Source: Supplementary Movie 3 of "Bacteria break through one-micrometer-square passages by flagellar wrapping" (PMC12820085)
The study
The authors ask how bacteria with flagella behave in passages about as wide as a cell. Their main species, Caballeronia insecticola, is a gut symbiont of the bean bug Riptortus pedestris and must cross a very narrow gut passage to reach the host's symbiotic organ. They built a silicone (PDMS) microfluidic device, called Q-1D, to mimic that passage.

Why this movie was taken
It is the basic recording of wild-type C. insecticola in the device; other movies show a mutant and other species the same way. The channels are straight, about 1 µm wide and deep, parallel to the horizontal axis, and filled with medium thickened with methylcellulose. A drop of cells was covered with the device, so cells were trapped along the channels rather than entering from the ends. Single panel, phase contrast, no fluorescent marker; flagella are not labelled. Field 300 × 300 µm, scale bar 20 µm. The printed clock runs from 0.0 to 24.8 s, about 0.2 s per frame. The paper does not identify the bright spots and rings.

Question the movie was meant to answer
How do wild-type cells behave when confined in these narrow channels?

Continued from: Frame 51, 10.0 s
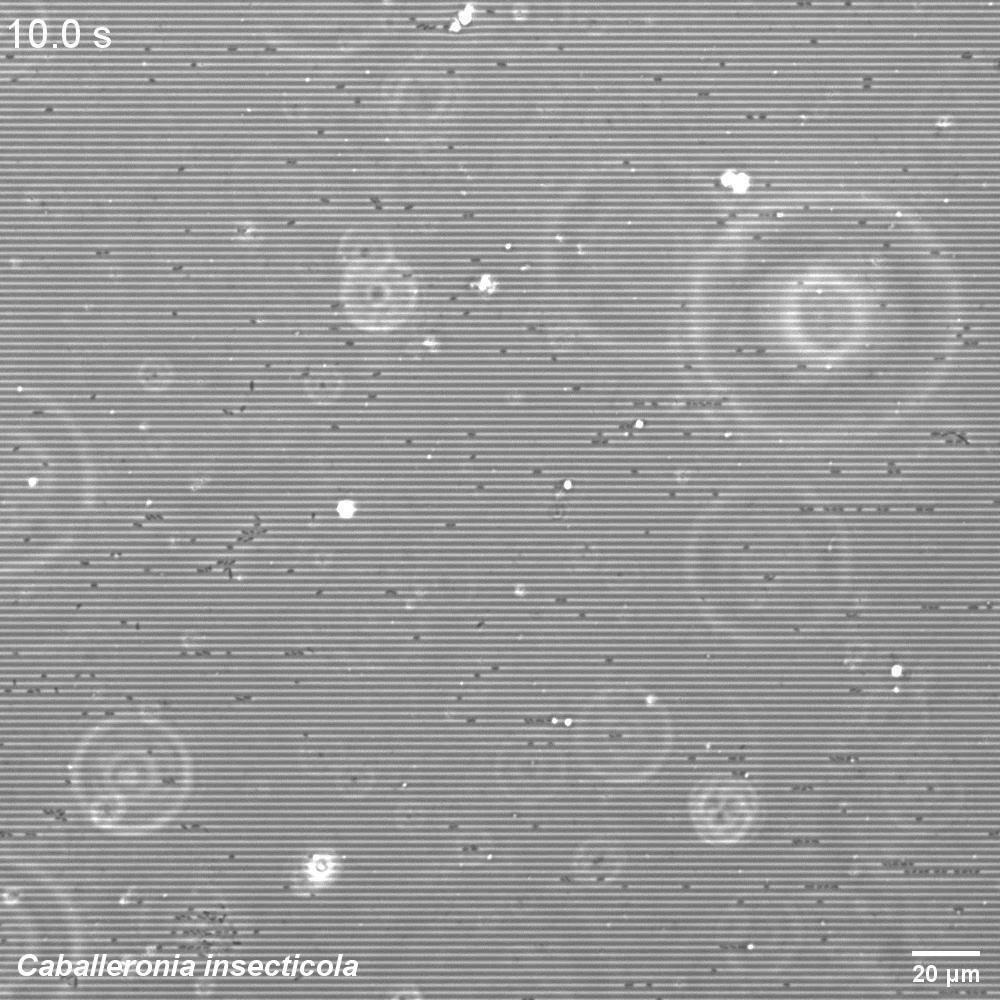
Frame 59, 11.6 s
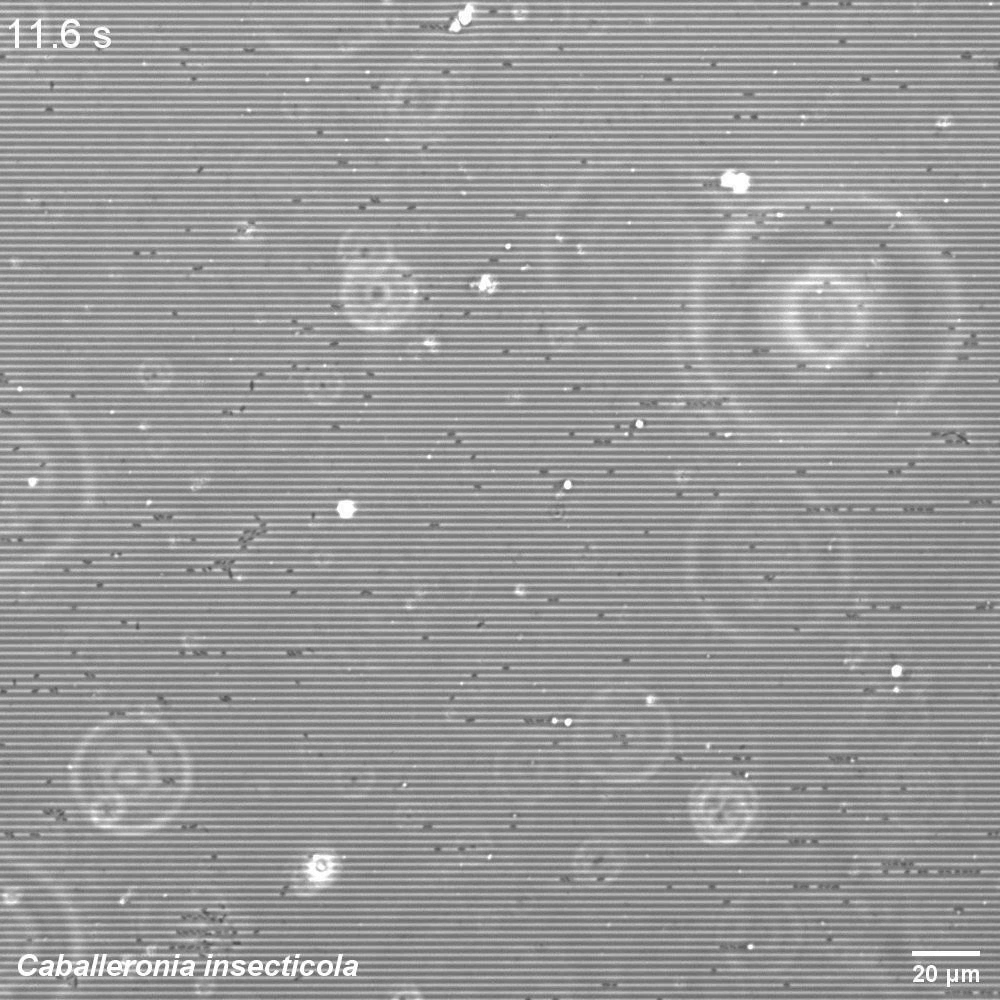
Wild-type cells keep up strong thrust, and contact with a tangle or jam clearly need not hold a cell. The rod that left the file beside the tangled group swims another 24 µm in 1.6 s, about 15 µm/s, until it is some 35 µm away. A second rod at that file's outer end has now moved about 3 µm off, opening a gap behind it. The lone rod that had backed away from a bright body is back against it, completing a full out-and-back trip of about 17 µm each way.

Two pairs travel about 13-15 µm in opposite directions in 1.6 s, near 8-9 µm/s, each loosening slightly, as expected if both members swim independently. In the former 17-µm file, the outermost rod goes about 3 µm further out, then turns and comes back about 4-5 µm to its neighbour. In the head-on encounter the gap narrows to about 1.5 µm. The file against the other bright body stays packed, with its cells still blocked or stalled.

In one channel a long rod, about 4 µm and pinched in the middle like two joined cells, slows and bows partly out of its groove. The device may seal poorly there.

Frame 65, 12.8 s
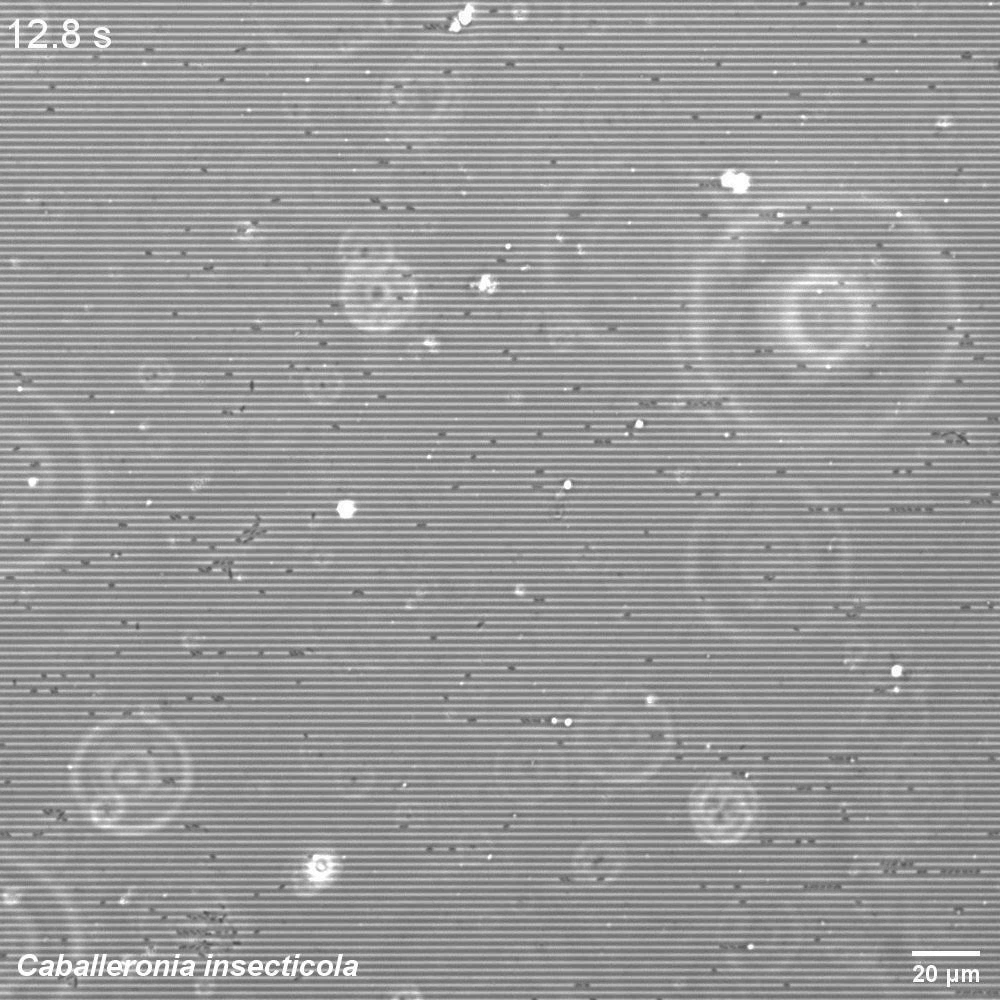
Wild-type cells keep driving themselves apart and together, and single cells now plainly go out and come back. Beside the tangled group, the rod that had moved about 3 µm off the file's outer end has rejoined it. A gap had opened behind it, so no neighbour was still pushing, and nothing lay close in front to push it back. The rod that left earlier has also turned, about 42 µm out, and started back, with no cell near it. Since neither can turn its body round, motor reversal is the likely cause in both.

Elsewhere, a compact file loosens from about 8 to 15 µm as its front rods swim roughly 8 µm ahead, and a closely spaced pair splits when one member apparently travels 12-13 µm while its partner hardly moves. These breakups again point to independent motors rather than flow.

The long rod that had bowed out of its groove now tilts to about 45 degrees, one end still in its channel and the other over the ridge. It is leaving its channel, probably through a poorly sealed spot.

The fastest lone rods still cover 14-16 µm in 1.2 s, so thrust has not declined. The file against the bright body remains packed, with no visible escape.

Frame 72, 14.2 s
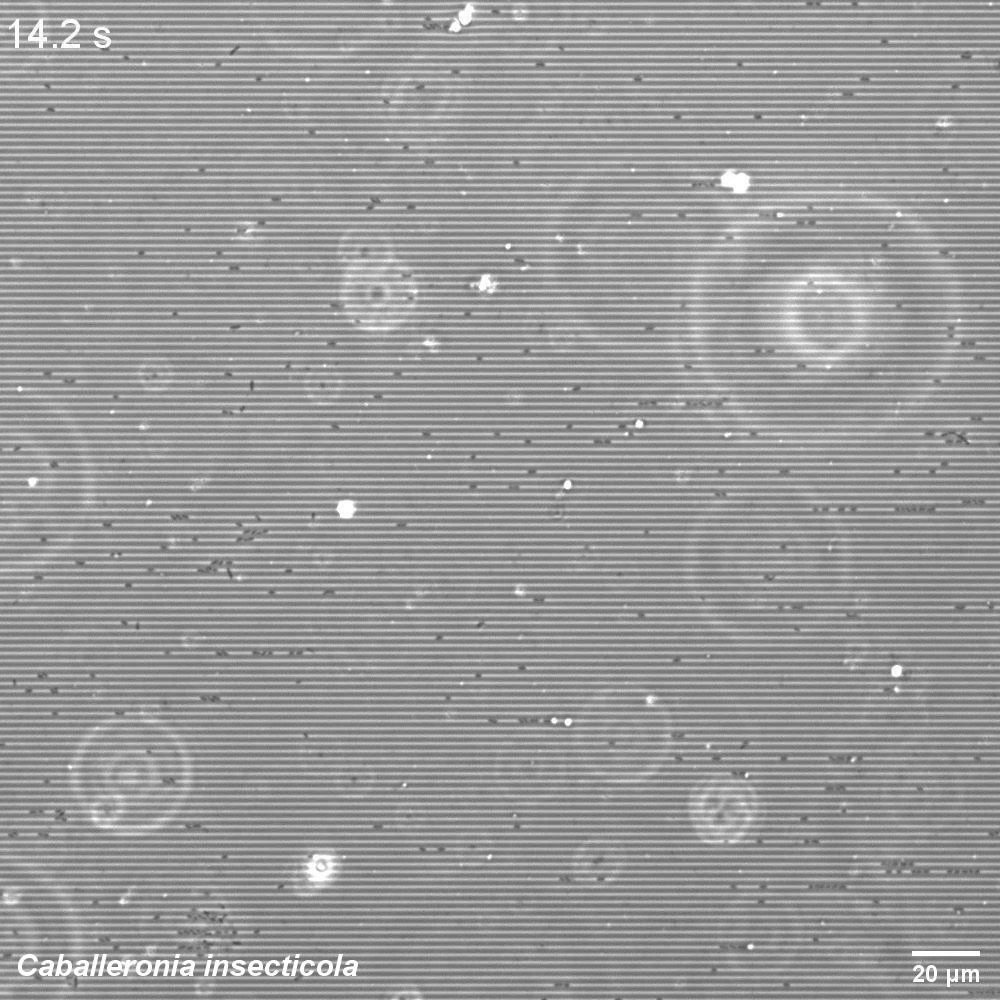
Wild-type cells keep swimming toward cells that have already stopped, which shows how jams can grow without any attachment. A lone rod travels about 6 µm toward the file still packed against the bright body, cutting its gap from roughly 13 to 6 µm. In another channel, trailing rods advance about 8 µm toward a front that hardly moves, so the loose group shortens from about 34 to 26 µm. Their motors probably keep turning until contact or trapped medium resists them; nothing here shows that they sense the blockage ahead.

The rod that turned far out from the tangle's file now swims back about 26 µm in 1.4 s, near 19 µm/s, and is about 13 µm from rejoining. At least twelve other isolated rods turn in this interval. Elsewhere, two rods approach head-on and end up touching, with neither backing out by the end; one of them had itself turned round shortly before.

Unblocked cells lose no thrust: lone rods cover up to 15-20 µm in opposite directions in 1.4 s. Several files only creep by 1-2 µm, so motion still depends strongly on what shares the channel. The rod leaving its groove rotates further and now slants across the ridge.

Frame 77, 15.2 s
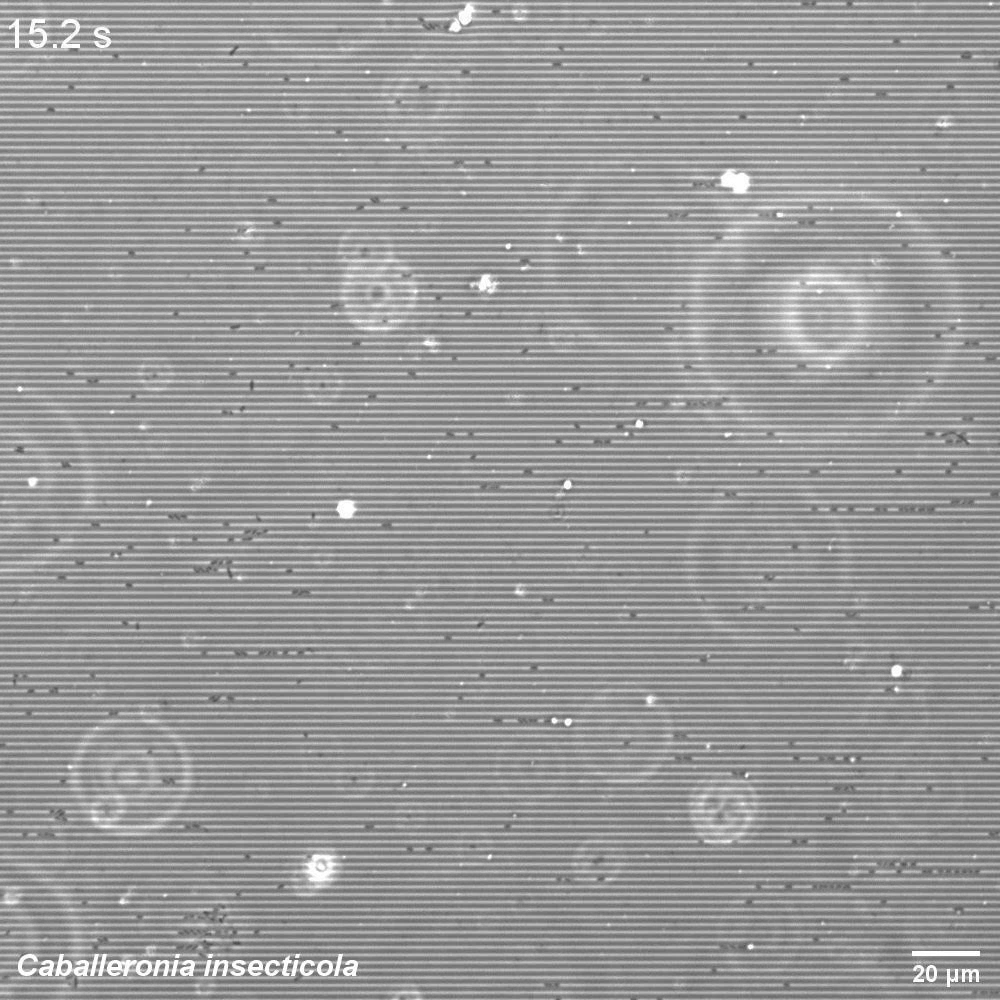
Wild-type cells swimming toward each other in the same channel now meet end to end, showing how opposing thrust alone can start a jam. In two channels, rods about 10 µm apart close until they touch. In two others, lone opposing rods narrow their separations from about 24 to 6 µm and from 19 to 4 µm, with some cells travelling 7-9 µm in 1 s. Trapped medium therefore does not prevent close approach.

Travel in the other direction goes on as well. The rod that had left the tangle's file and turned some 42 µm out has now swum all the way back and rejoined it, so a jam can lose a cell and regain it. In the former 17-µm file, still spread over about 26 µm, an inner rod leaves the outer group and swims 3-4 µm back toward the packed end. A lone rod with its stretch of channel to itself goes about 4 µm one way and 4 µm back.

At the bright body, the approaching rod slows, and its gap to the packed file closes from about 6 to 4-5 µm.

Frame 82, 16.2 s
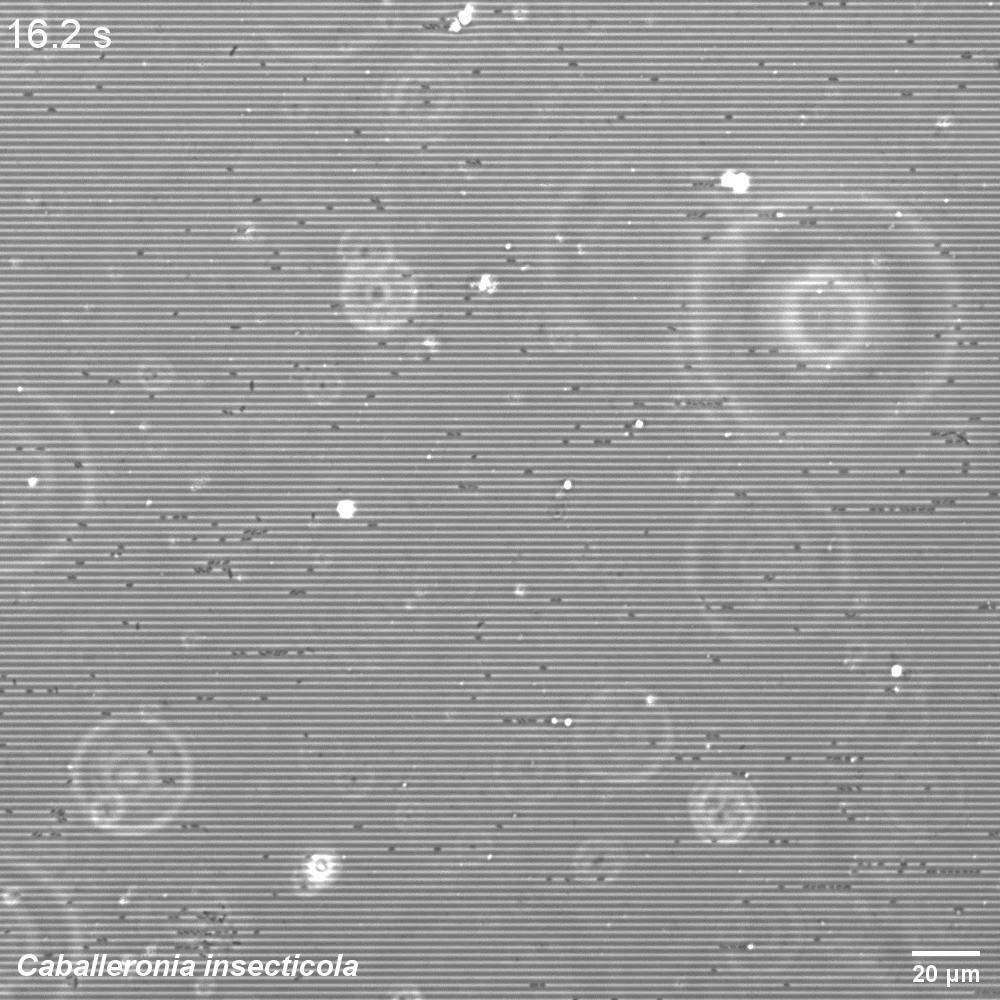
The wild-type cells' motors keep driving encounters to contact: both opposing pairs that were closing at 15.2 s have now met end to end. In one pair both rods move; in the other, one does most of the travelling. Contact need not mean a standstill. Two pairs that had already met slide along as units, by about 5 and 6-7 µm, so one member is being pushed backwards or has changed direction and now swims with its partner.

Blockages still gather live swimmers. Trailing rods close on another file, shortening it from roughly 31 to 22 µm. At the bright body, the arriving rod closes to about 1-2 µm from the packed file and probably blocks its exit.

Other cells separate. Two touching rods that both travel the same way part as one goes about 9 µm ahead and other cells fall behind. In the former 17-µm file, the inner rod that turned back has almost reached the packed end. A lone rod swims about 5 µm, then 2 µm back, with nothing near it, so reversal continues outside jams. The fastest lone rods still cover about 11-13 µm in 1 s, so thrust persists.

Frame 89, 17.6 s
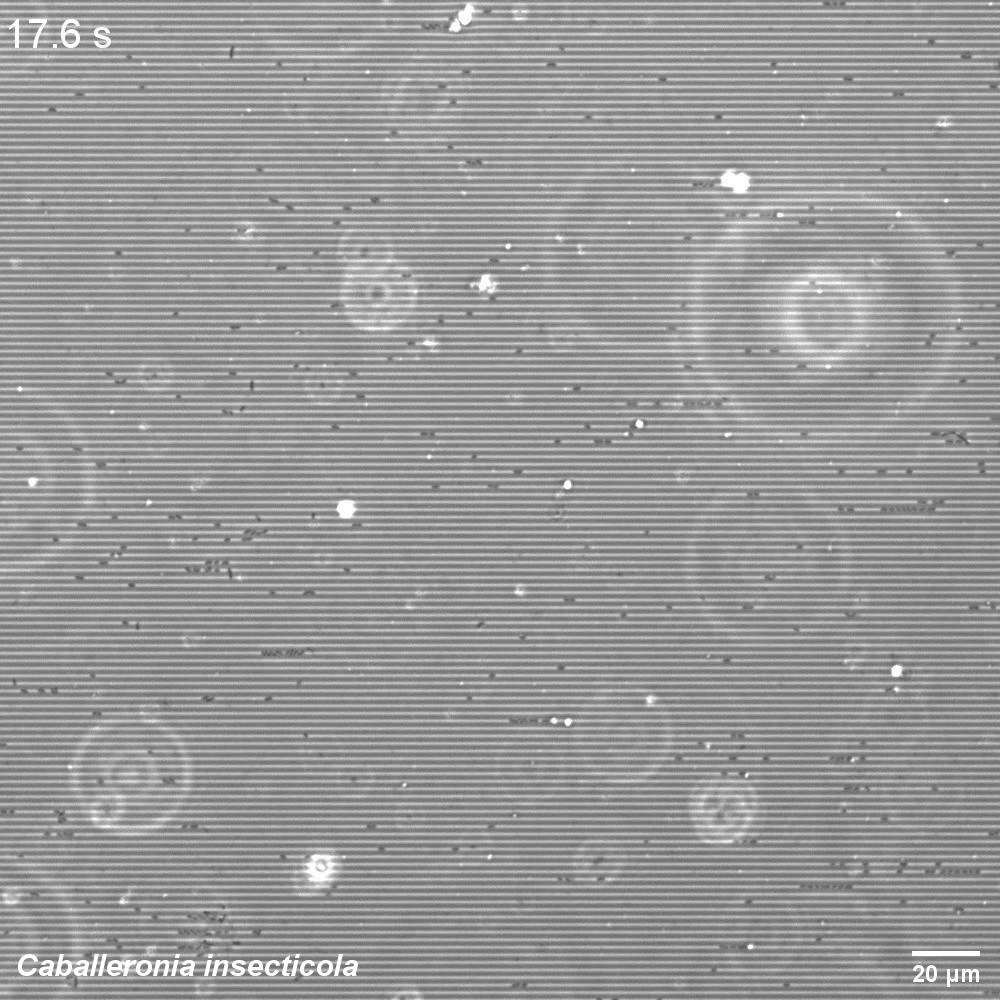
Wild-type cells that met head-on now back away from each other, which shows that a cell can change its direction of travel after contact. In one channel the two rods that came together near 15 s separate almost symmetrically, moving about 8 and 6 µm, each going back the way it came. Release of dividing sisters cannot explain this, because they arrived from opposite sides. In another, a lone rod that had swum up to a pair leaves it again by about 6 µm. Both rods of the first encounter have probably reversed their motors. Reversal does not need contact, though: a lone rod elsewhere runs about 12 µm and turns back with no cell within 25 µm.

Contact does not always lead to release. One head-on pair still sits where it met, and another, still touching, slides about 8 µm. A long file tightens from about 22 to 13 µm as its trailing rods catch up, and a pair travels about 12 µm toward a file beside a bright spot. The file against the bright body, now joined by the arriving rod, spans about 12 µm.

The long rod that tilted out of its groove has come to lie squarely across the ridge and stays there.

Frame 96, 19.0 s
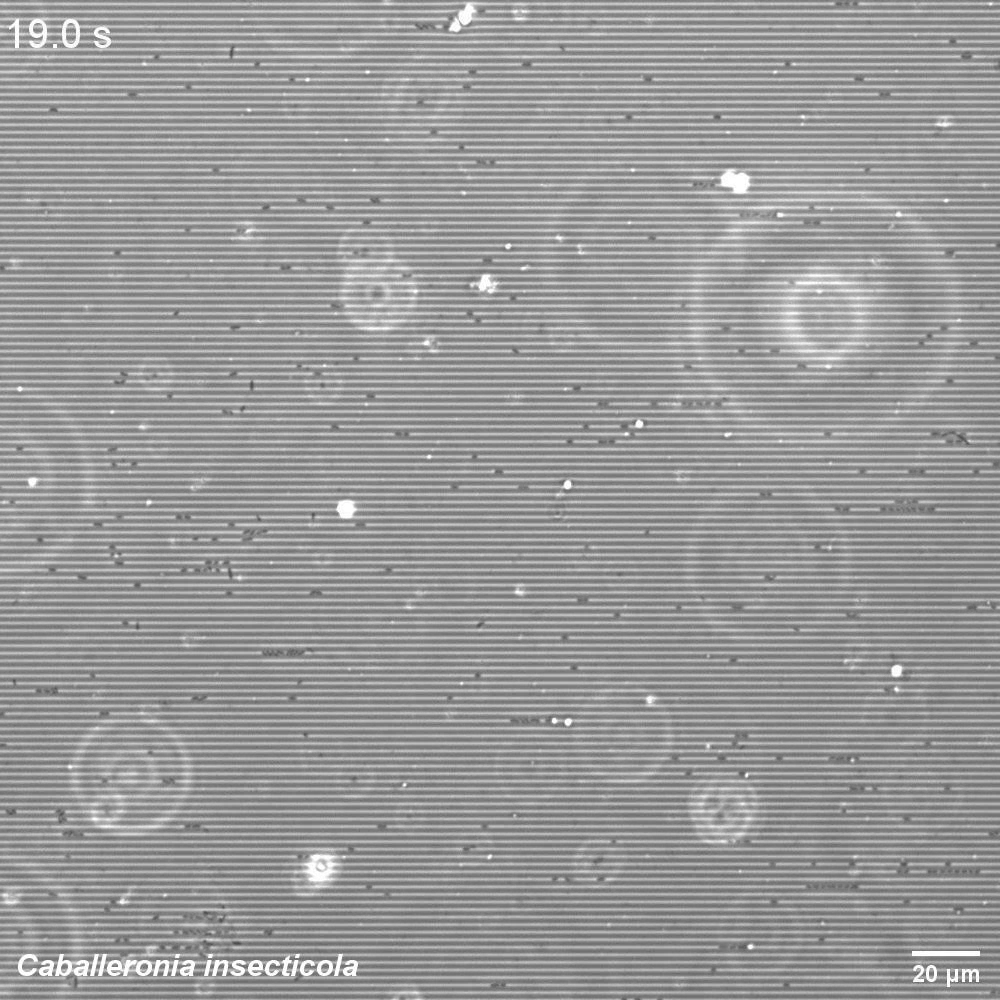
Wild-type cells keep up a shifting single-file traffic: steady swimming packs them behind slow or stopped cells, while reversals and departures loosen the files again. A loose file of about 13 µm closes to 6 µm as trailing rods catch up with a front that hardly moves. Another, beside a bright spot, tightens from about 15 to 11 µm. In models of active particles, persistent swimmers that block one another cluster without any attraction, and that would be enough to explain this packing.

Release continues too. The former 17-µm file lengthens from about 29 to 37 µm as its outer rods swim away from a packed end that stays put. Between them a single rod swims about 8 µm out, turns, and comes most of the way back, shuttling alone in the gap. Elsewhere an isolated rod runs about 9 µm and then 7 µm back, so clear reversals by lone swimmers continue. One pair that met head-on and sat still for about 3 s now starts to slide away as a unit.

The packed files of about 12-16 µm barely change, so blocked cells can stay put despite active swimmers nearby. Thrust shows no sign of fading: the fastest lone rods cover 12-19 µm, near 9-14 µm/s.

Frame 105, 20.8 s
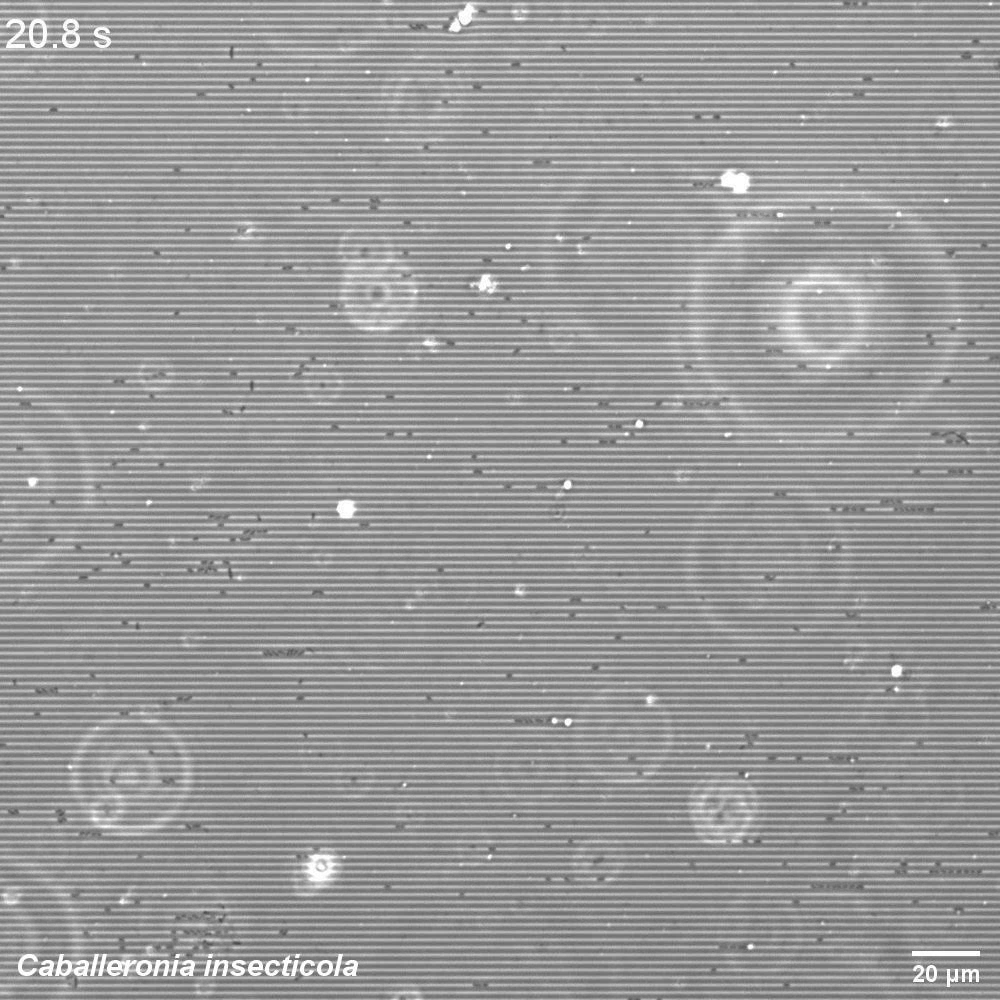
Wild-type cells keep exchanging places within their files by swimming, so a jam can persist while individual members leave it. The packed section of one opened file shortens from about 17 to 13 µm as rods move across the gap toward the outer pair, forming a looser outer group. Those rods had earlier swum inward across the same gap, so at least some have probably reversed.

A touching pair opens by about 3-4 µm, its rods shifting in opposite directions. It formed when two rods met head-on, so this is another case of cells backing off after contact rather than dividing sisters parting. Reversal without contact is just as plain: one isolated rod runs about 9 µm and then 12 µm back, and another about 7 and 9 µm.

The pair that met head-on and then sat still now travels about 17 µm in 1.8 s, near 9 µm/s, as a unit. One member therefore moves opposite to the way it arrived; it may have reversed, or it may be pushed, though a speed this high suggests that both drive. Files against bright bodies barely change, so active neighbours in other channels do not free them.

